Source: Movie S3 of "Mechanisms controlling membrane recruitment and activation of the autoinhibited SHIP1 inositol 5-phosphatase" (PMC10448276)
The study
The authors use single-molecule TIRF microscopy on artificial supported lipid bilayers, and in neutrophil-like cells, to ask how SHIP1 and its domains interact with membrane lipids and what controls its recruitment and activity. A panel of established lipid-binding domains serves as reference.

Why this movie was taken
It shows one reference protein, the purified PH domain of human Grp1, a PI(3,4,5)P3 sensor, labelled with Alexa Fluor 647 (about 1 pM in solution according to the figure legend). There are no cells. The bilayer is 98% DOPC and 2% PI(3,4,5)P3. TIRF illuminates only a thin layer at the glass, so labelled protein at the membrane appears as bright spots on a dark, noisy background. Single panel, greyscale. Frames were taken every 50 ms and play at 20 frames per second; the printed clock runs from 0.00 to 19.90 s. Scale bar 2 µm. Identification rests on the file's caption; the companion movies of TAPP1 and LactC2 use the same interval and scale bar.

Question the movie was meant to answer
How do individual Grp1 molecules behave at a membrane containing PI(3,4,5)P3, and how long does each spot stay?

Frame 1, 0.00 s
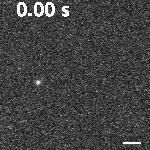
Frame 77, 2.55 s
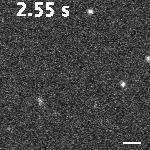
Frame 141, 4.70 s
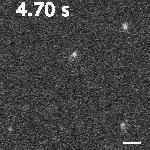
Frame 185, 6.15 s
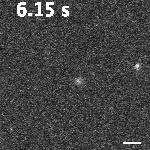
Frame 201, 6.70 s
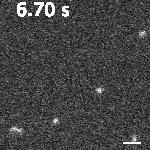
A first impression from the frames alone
Domains land thousands of times more often than 1 pM Grp1 in solution could supply by diffusion. Frames and earlier counts: about 2.5 interior landings per second until about 14 s (roughly 35 in all), in a field about 17 µm wide. The stated concentration is about 1 pM, or about 6e-7 molecules per µm³. If a small protein diffuses at roughly 100 µm²/s in solution (assumed), the layer that can reach the membrane in 14 s is about 50 µm deep, and above this field it would hold only about 0.01 molecule. A very fast on-rate does not solve this: it would make a released domain rebind within nanometres, not produce landings micrometres from any lost spot. Possible explanations: the real free concentration is closer to nanomolar; convection delivers protein; domains recycle from the surrounding membrane through flights in solution; or some 'landings' are dark dyes switching on. Each changes the meaning of landing and loss, and of the note that picomolar protein limits occupancy.

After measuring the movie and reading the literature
Excess landings at 1 pM are a unit error
Single Grp1 domains do land on the membrane several times a second, but the claim that this is thousands of times too often rests on a 1000-fold unit slip: 1 pM is 0.0006, not 0.0000006, molecules per cubic micrometre, and at the right value ordinary release and rebinding is enough to account for the number of landings.

A labelled Grp1 domain lands on a PIP3 bilayer, wanders for about half a second and is lost. The first reader counted landings and concluded that 1 pM protein could not supply them, by a factor of thousands.

What cannot be tested here comes first: no file measures the free concentration, varies it or washes it out. I can only ask whether 1 pM would be enough.

The landings are real. After removing repeated frames I found 65 interior landings in 20 s, or 73 with another selection, 0.018-0.021 per µm2 per s. Four of four named examples appear on dark membrane.

The paradox is a unit error. One picomolar is 6.0e-4 molecules per µm3; the reader used 6e-7. The 50 µm layer above the field holds 8.3 molecules, not 0.008. The remaining four- to eight-fold gap comes from letting each molecule land only once. Released domains can land again, and at steady state landings balance losses.

The implied on-rate, 30 µm/s, is modest and gives a rebinding length near 3 µm, not nanometres. Simulations at exactly 1 pM gave 71-159 landings per field in 42 of 42 runs; the data correspond to about 101. The on-rate came from the data, so this shows sufficiency only. Passed through my tracker, that setting gave too few landings (26-56); a slightly faster exchange at 1 pM gave 23-67, reaching 65 in 1 of 15 runs. The movie sits at the upper end, not a thousand-fold outside.

Landings cluster near recent losses, 14 pairs against about 4 by chance. Recycling simulations gave 2-14, no-recycling 0-9. Rebinding after flights is therefore likely but inferred, and the real movie also has more backward pairs than the model (7 against 0-5). TAPP1 shows the forward excess clearly (53 against 16.5), LactC2 does not (2 against 1.4).

The model does not fit everything. Real tracks are shorter, landings are more clumped than in all 15 faster runs, and after 14.5 s spots are scarcer than in any simulated run. The cause is untested; bleaching, optics after 17 s or dye blinking (buffer) are possible.

The source paper plots dwell times, in Figure 1E and Supplementary Figure 1B, and no landing rate that I found. The nearest opened paper already describes release, flight and return on bilayers. Verdict: the claimed excess is an arithmetic error; nothing new remains beyond a count.

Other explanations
Free concentration really nanomolar: not needed, not excluded without measurement; about 4%. A free concentration within a few-fold of 1 pM is fully open.
Convection: not needed; no test run; about 3%.
Recycling through solution flights: likely part of the ordinary exchange, not an anomaly; about 75% that some occurs in Grp1. For: 14 vs 3.9 pairs. Against: 7 backward pairs; the recycling and no-recycling ranges overlap (2-14 vs 0-9), and LactC2 shows none. TAPP1 is clearer (53 forward, 15 backward, 16.5 chance), though tracks broken by long in-plane steps were not simulated for TAPP1.
Dark dyes switching on: the kinetics buffer contains 20 mM BME, and the scavenger mix glucose oxidase, catalase and Trolox, so blinking is possible. Not tested; as main cause about 3%.
Track fragments inflating the count: the short real tracks (0.39 s) allow this; it would lower the true rate and weaken the claim further.
Lull after 14.5 s: 4 landings in the quietest 5 s is matched by 5 of 15 recycling runs and 1 of 5 earlier ones, but the mean of 0.21 spots is matched by 0 of 20 rendered recycling runs, 0 of 14 rendered no-recycling runs and 0 of 42 unrendered runs (lowest 0.22). So equilibrium exchange as modelled does not fully explain it; local bleaching, a late optical change or local depletion are untested.

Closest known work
Nearest, opened (passages): PMC4671060, C2 domains on supported bilayers at 20 frames/s, 0.017 spots per µm2, arrivals counted at 2e-4 per s per µm2, micrometre jumps explained by excursions in solution with D about 100 µm2/s; it credits Knight and Falke with observing dissociation and rapid rebinding of PH domains. Same: density, release, flight, return. Differs: C2A on PS; jumps are joined into tracks there, and its counted arrivals are about 90 times fewer per area. Nothing conceptual is left as new here; only a landing count for this Grp1 movie.
PMC5738497 (opened in passages): GRP1 PH domain at 800 pM as a saturating single-molecule PIP3 sensor; different use.
PMC4161299 (abstract only): PTEN hopping along the membrane of Dictyostelium.

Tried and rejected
Mass balance as a separate test of a supply gap: bound density is about 3% of channel content, no gap. Focus or laser loss as the cause of the late lull: unlikely to 16 s, open after 17 s. My first reading that the lull lay at the edge of simulated fluctuation compared interior landings with whole-field simulations; repeated like for like, the landing count is ordinary but the spot number is not matched. k = 30 µm/s through the tracker gave too few landings, so k = 40 was tried. No-recycling simulations give landing counts as high (44-65), so the count alone does not show rebinding. Three literature searches found no report of GRP1 landing rates.

